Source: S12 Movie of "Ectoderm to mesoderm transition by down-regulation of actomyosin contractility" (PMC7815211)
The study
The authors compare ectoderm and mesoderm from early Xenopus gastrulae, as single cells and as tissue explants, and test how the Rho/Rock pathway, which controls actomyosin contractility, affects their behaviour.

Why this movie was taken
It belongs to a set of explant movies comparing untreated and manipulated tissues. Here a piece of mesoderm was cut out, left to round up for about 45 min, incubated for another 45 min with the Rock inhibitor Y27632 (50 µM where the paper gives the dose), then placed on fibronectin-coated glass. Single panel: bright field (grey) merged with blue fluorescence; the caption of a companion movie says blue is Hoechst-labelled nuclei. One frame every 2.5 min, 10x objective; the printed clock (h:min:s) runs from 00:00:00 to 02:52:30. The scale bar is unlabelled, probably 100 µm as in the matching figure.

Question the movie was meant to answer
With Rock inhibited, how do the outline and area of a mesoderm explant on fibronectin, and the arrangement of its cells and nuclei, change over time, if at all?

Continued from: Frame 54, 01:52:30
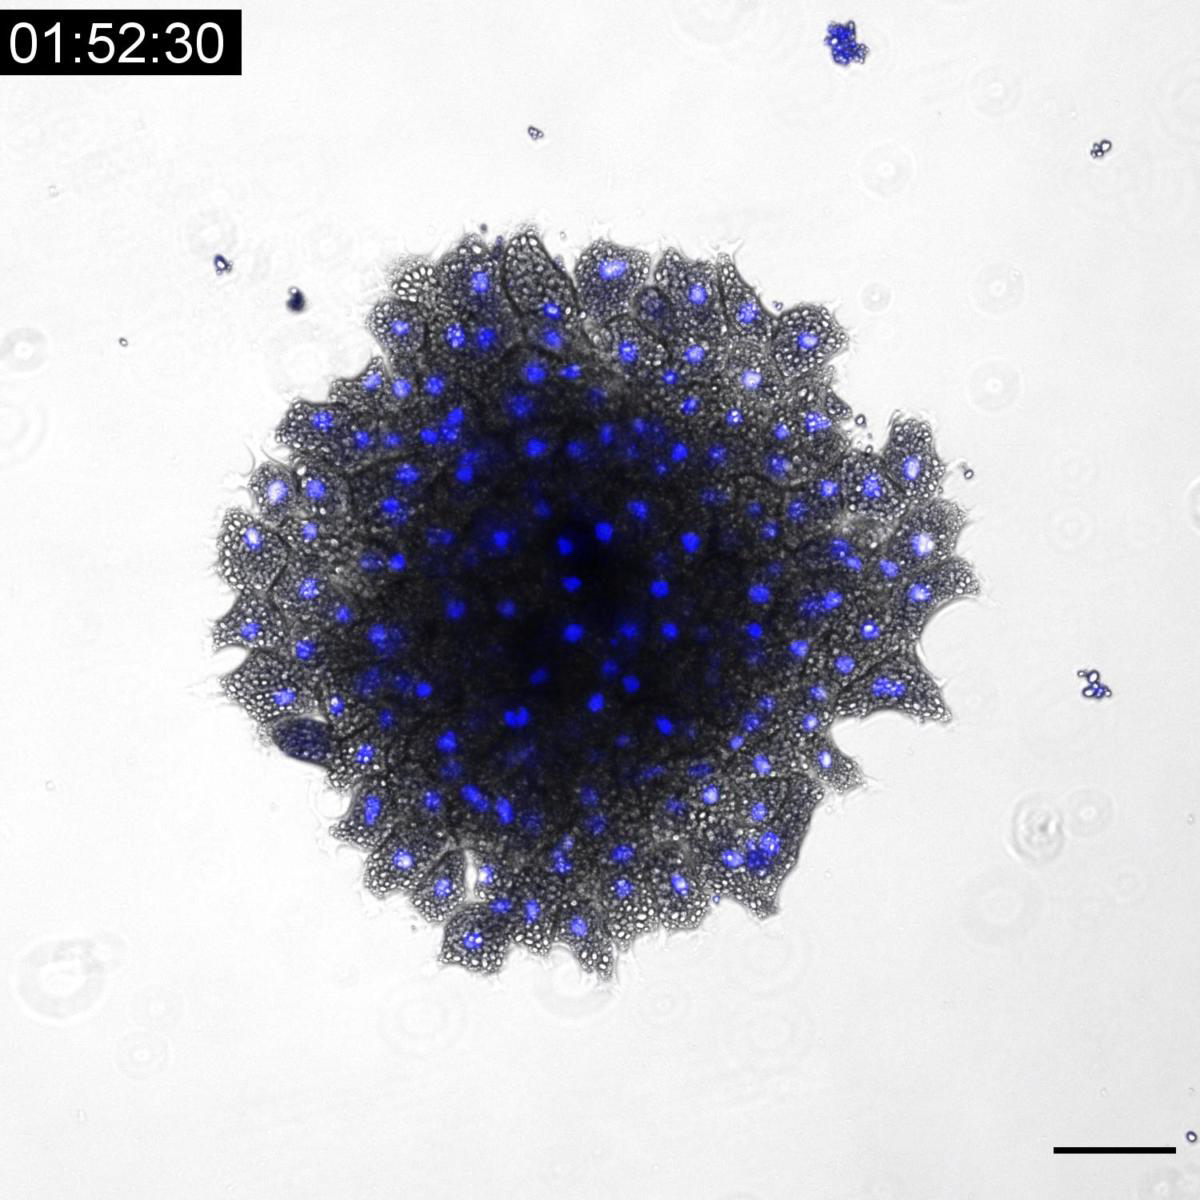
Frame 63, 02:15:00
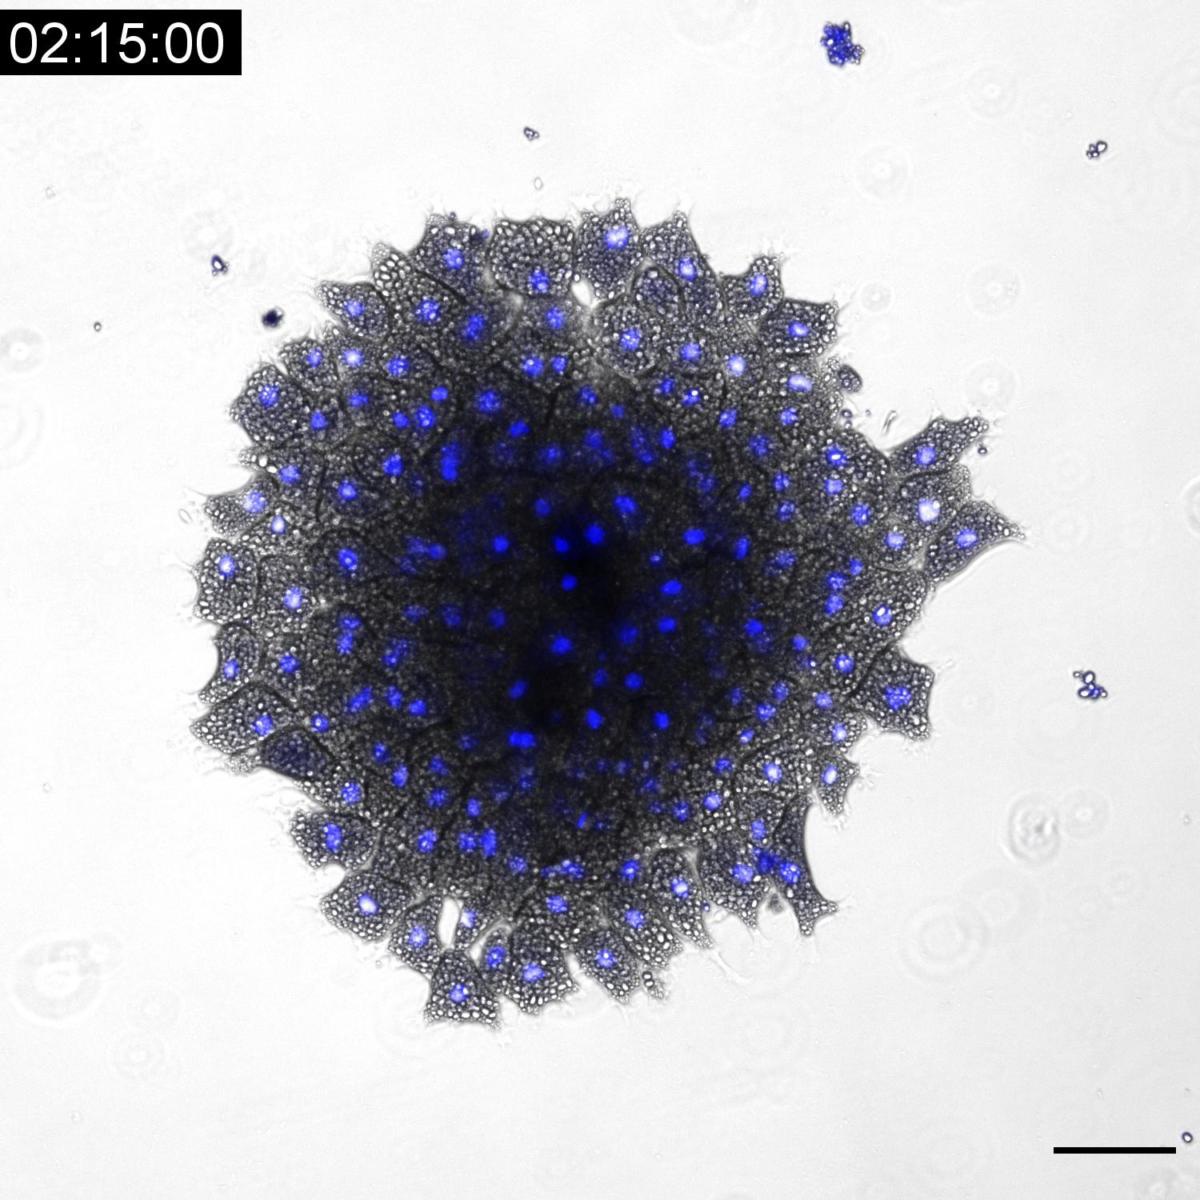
The mesoderm keeps spreading but has begun to slow: it reaches roughly 690 by 680 µm including its farthest tips, about 15% more area, and its edge advances about 1.0 µm/min instead of 1.3–1.4. Marginal nuclei mostly move outward about 10–30 µm, the fastest about 40, while central ones move less than 10, so the margin still leads.

Cohesion is now failing at more places within the sheet. The earlier slit widens into an open gap about 40 µm long, and by 02:00 a second opens on the opposite flank. Nearby clefts lengthen, leaving some marginal cells narrow and joined mainly at their inner ends. Outward traction probably exceeds what those contacts can hold, perhaps because thinning leaves too few cells to fill in. The breaks remain local, and neighbours bridge them.

The dark wedge at another margin narrows to a neck and comes free by about 02:00 as a yolk-filled body about 30 µm long. It shows no nucleus, so it is probably a piece of a cell rather than a migrating cell. One cell extends into a pointed process well ahead of its flank but stays connected, and the deep arc beside it begins to fill. The dense cell barely moves as neighbours overtake it, suggesting it has little motility of its own. No nucleated cell has crawled away.

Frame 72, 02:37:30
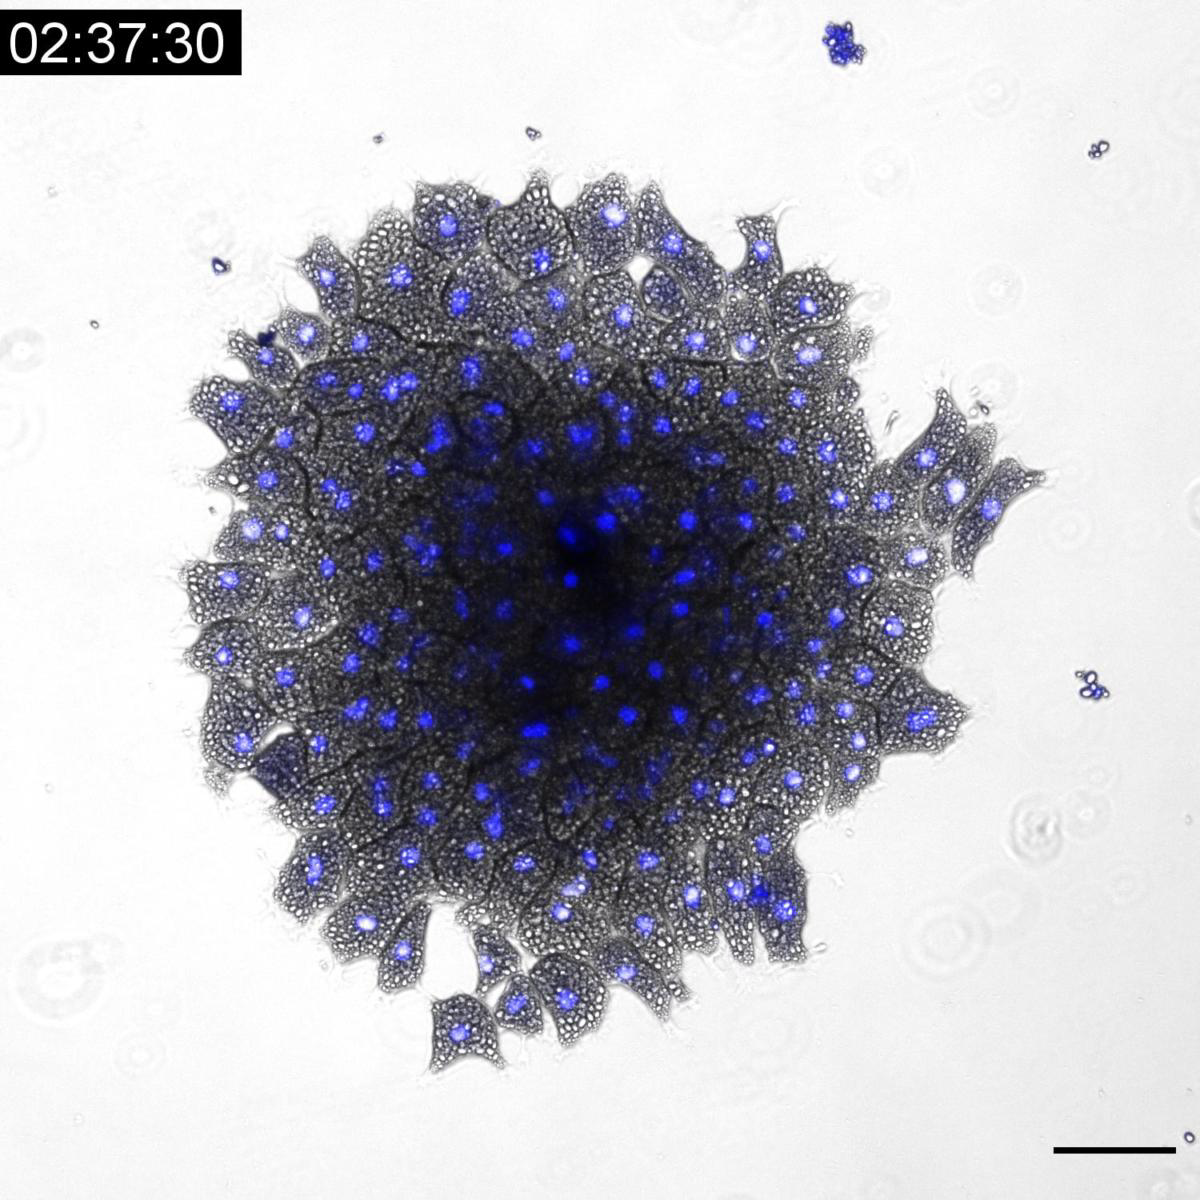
The mesoderm is still spreading, but the pace eases further, to about 0.75 µm/min at the edge. It reaches roughly 715 by 745 µm including tips, perhaps 10% more area, and most marginal nuclei advance only about 10–20 µm while central ones mostly stay put. Thinner tissue may leave fewer deep cells to feed the sheet, and the core keeps lightening.

Contacts at the margin give way further. The older gap tears open to the outside by about 02:30, leaving its outermost cell joined to the tissue mainly through a narrow contact with one neighbour. On the pointed flank, the leading cell becomes spindle-shaped and frees its trailing end, yet stays attached along its side. By about 02:35 a crescent-shaped gap also opens between the dense cell and the neighbour that is overtaking it.

Contacts also re-form: the gap on the opposite flank appears to close as another opens beside it, and cells fill the deep concave arc. Adhesion therefore probably remains dynamic rather than lost under Rock inhibition, and no nucleated cell has fully escaped. The advancing margin catches up with the shed yolk-filled body by about 02:30, and the body comes to lie against it, so even this piece is not left behind.

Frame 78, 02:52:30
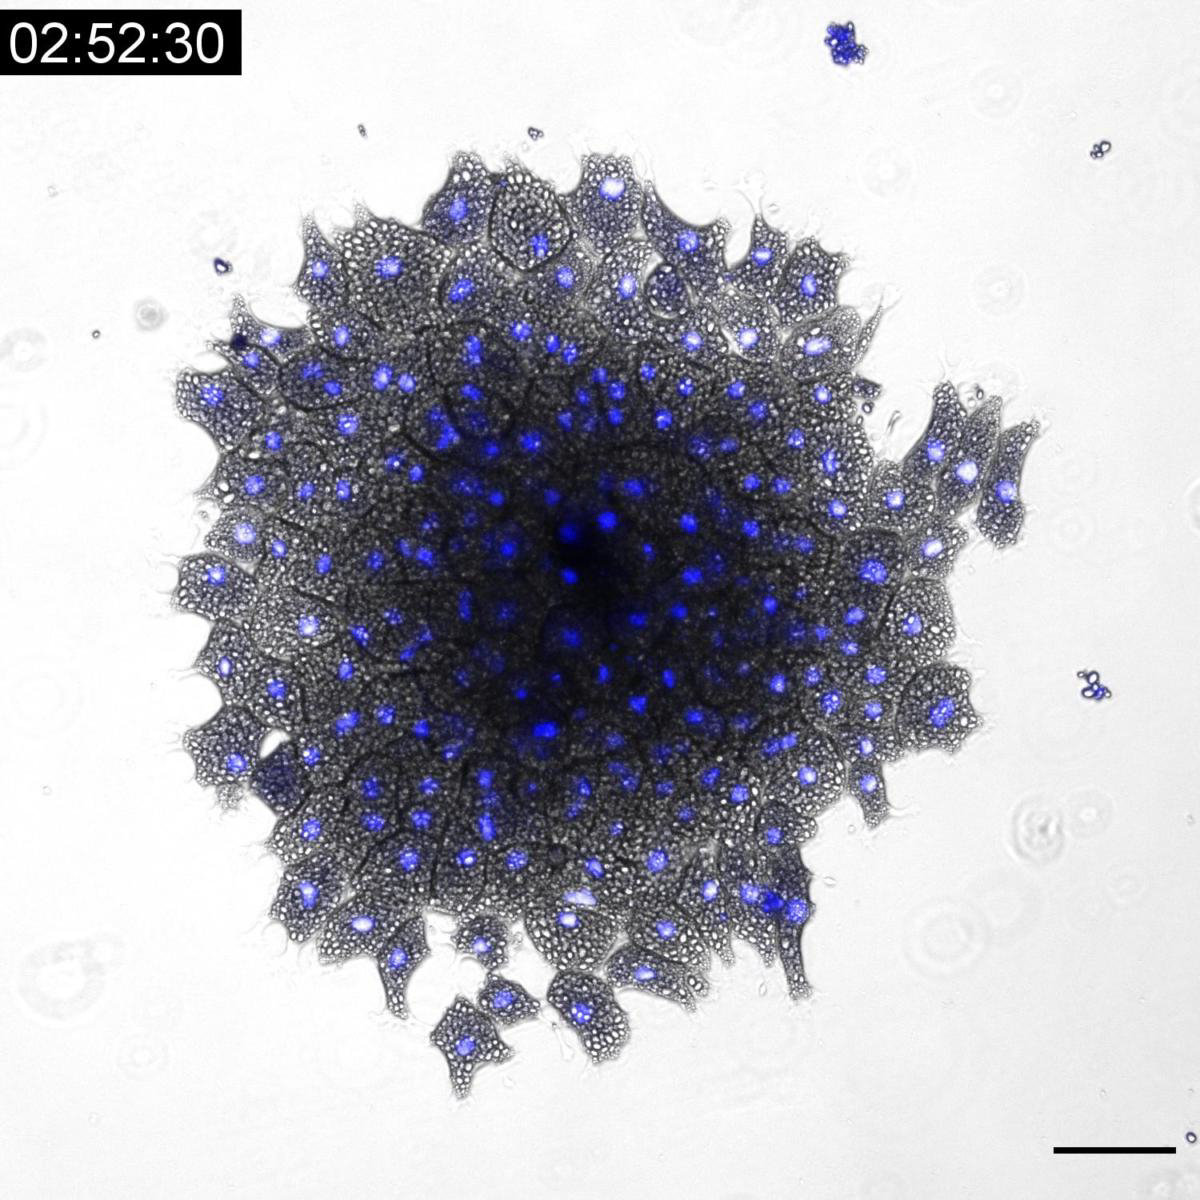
The mesoderm is still spreading, more slowly again. Most marginal nuclei advance only about 2–12 µm in 15 min, the fastest nearly 20, while the centre stays nearly fixed; the tissue adds about 5% area.

Cohesion loosens furthest beside the torn gap. Two outer cells part from their neighbour by about 02:45–02:50, with only fine strands left between, and a third carries them on thin contacts, so they are close to escaping. The neighbour keeps at most a narrow inner contact. The spindle cell on the pointed flank pivots, draws in its tip and tail, then extends again, and by 02:50 only its front half still touches the sheet. The gap beside the dense cell stays open. Elsewhere a marginal cell extends a thin process and then shortens it, and the opposite gap closes, so protrusions and contacts both remain dynamic.

Over the whole movie, the explant spreads five- to sixfold in area, thinning from a compact ball into a largely coherent sheet around a shrinking core, with looser margins, and it never visibly pulls back as a whole. In the companion movie of one untreated explant, by contrast, spreading only about doubles the area and whole flanks repeatedly snap back within 2.5 min. That fits Rock inhibition removing contractile recoil, though one explant of each kind cannot prove it.

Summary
This mesoderm explant works as a contest between marginal cells, which adhere to fibronectin and pull outward, and cell–cell adhesion plus contractility, which hold the tissue together. Rock inhibition should lower that contractility. At 00:00 the explant is a compact, opaque ball about 280 µm across. Patches of the margin flatten from about 5 min, and by 00:45 nearly the whole margin advances as spiky lobes. Most gaps between lobes fill in through 01:30, while thinning moves inward and many more nuclei become visible, probably as deep cells flatten or intercalate. Marginal nuclei move outward throughout while central ones stay nearly fixed, so the tissue stretches as a connected unit. The edge advances at a nearly constant 1.3–1.4 µm/min from about 00:25 to 01:50, then slows steadily to about 0.6. From about 01:45 contacts fail locally: some gaps close, but one tears open to the outside by about 02:30, and one yolk-filled piece without a visible nucleus is shed by about 02:00 and later met by the advancing margin. By 02:52 the tissue is a broad, largely coherent sheet around a small thick core, with a few cells barely attached.

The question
With Rock inhibited, the explant's outline changes from smooth and round to lobed and spiky, and its area grows roughly five- to sixfold without any overall retraction. Compare 00:00, 00:45, 01:30 and 02:52. Nuclei spread from a crowded disc into a widely spaced field, with the greatest outward movement at the margin. Cells change from a thick mass to a thin, mostly continuous sheet, with gaps and loosened marginal cells late (02:15, 02:52). The movie answers the descriptive question clearly. It answers the effect of Rock only partly, because it contains no untreated explant and contractility is not measured. The companion movie of one untreated mesoderm explant helps: that tissue compacts first, spreads only about two- to two-and-a-half-fold from its smallest area, keeps a thick core, and repeatedly loses part of a flank to sudden retraction within 2.5 min. The difference suggests that Rock normally drives this recoil and limits spreading, but it rests on one explant of each kind.

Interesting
1. Smooth concave arcs repeatedly form between advancing lobes (00:45, 01:30). Most fill, but one persists for almost an hour, to about 02:10, moving outward with the cells that anchor it. Arcs could reflect residual tension from incomplete inhibition or another myosin kinase, or merely passive stretching. Their presence is certain, the cause is not. Laser cuts along arcs, with phospho-myosin staining and a myosin inhibitor, would distinguish these.

2. Gaps open mainly after the sheet has thinned, just as the edge begins to slow, and some reseal. Cohesion may depend on deep cells being available to fill in. The timing is clear, the causal link is a guess. Explants of different starting thickness, with membrane and cadherin labels imaged in three dimensions, would test it.

3. One dense cell with diffuse Hoechst stays at the margin from about 01:15 to the end, carried outward early and later overtaken by neighbours, with a gap opening beside it from about 02:35. It may be dying yet still attached, showing that a passive cell can be towed, or it may just be too thick for its nucleus to show. I am confident it differs, but unsure it is dying. A viability dye or caspase reporter and a membrane label would tell.

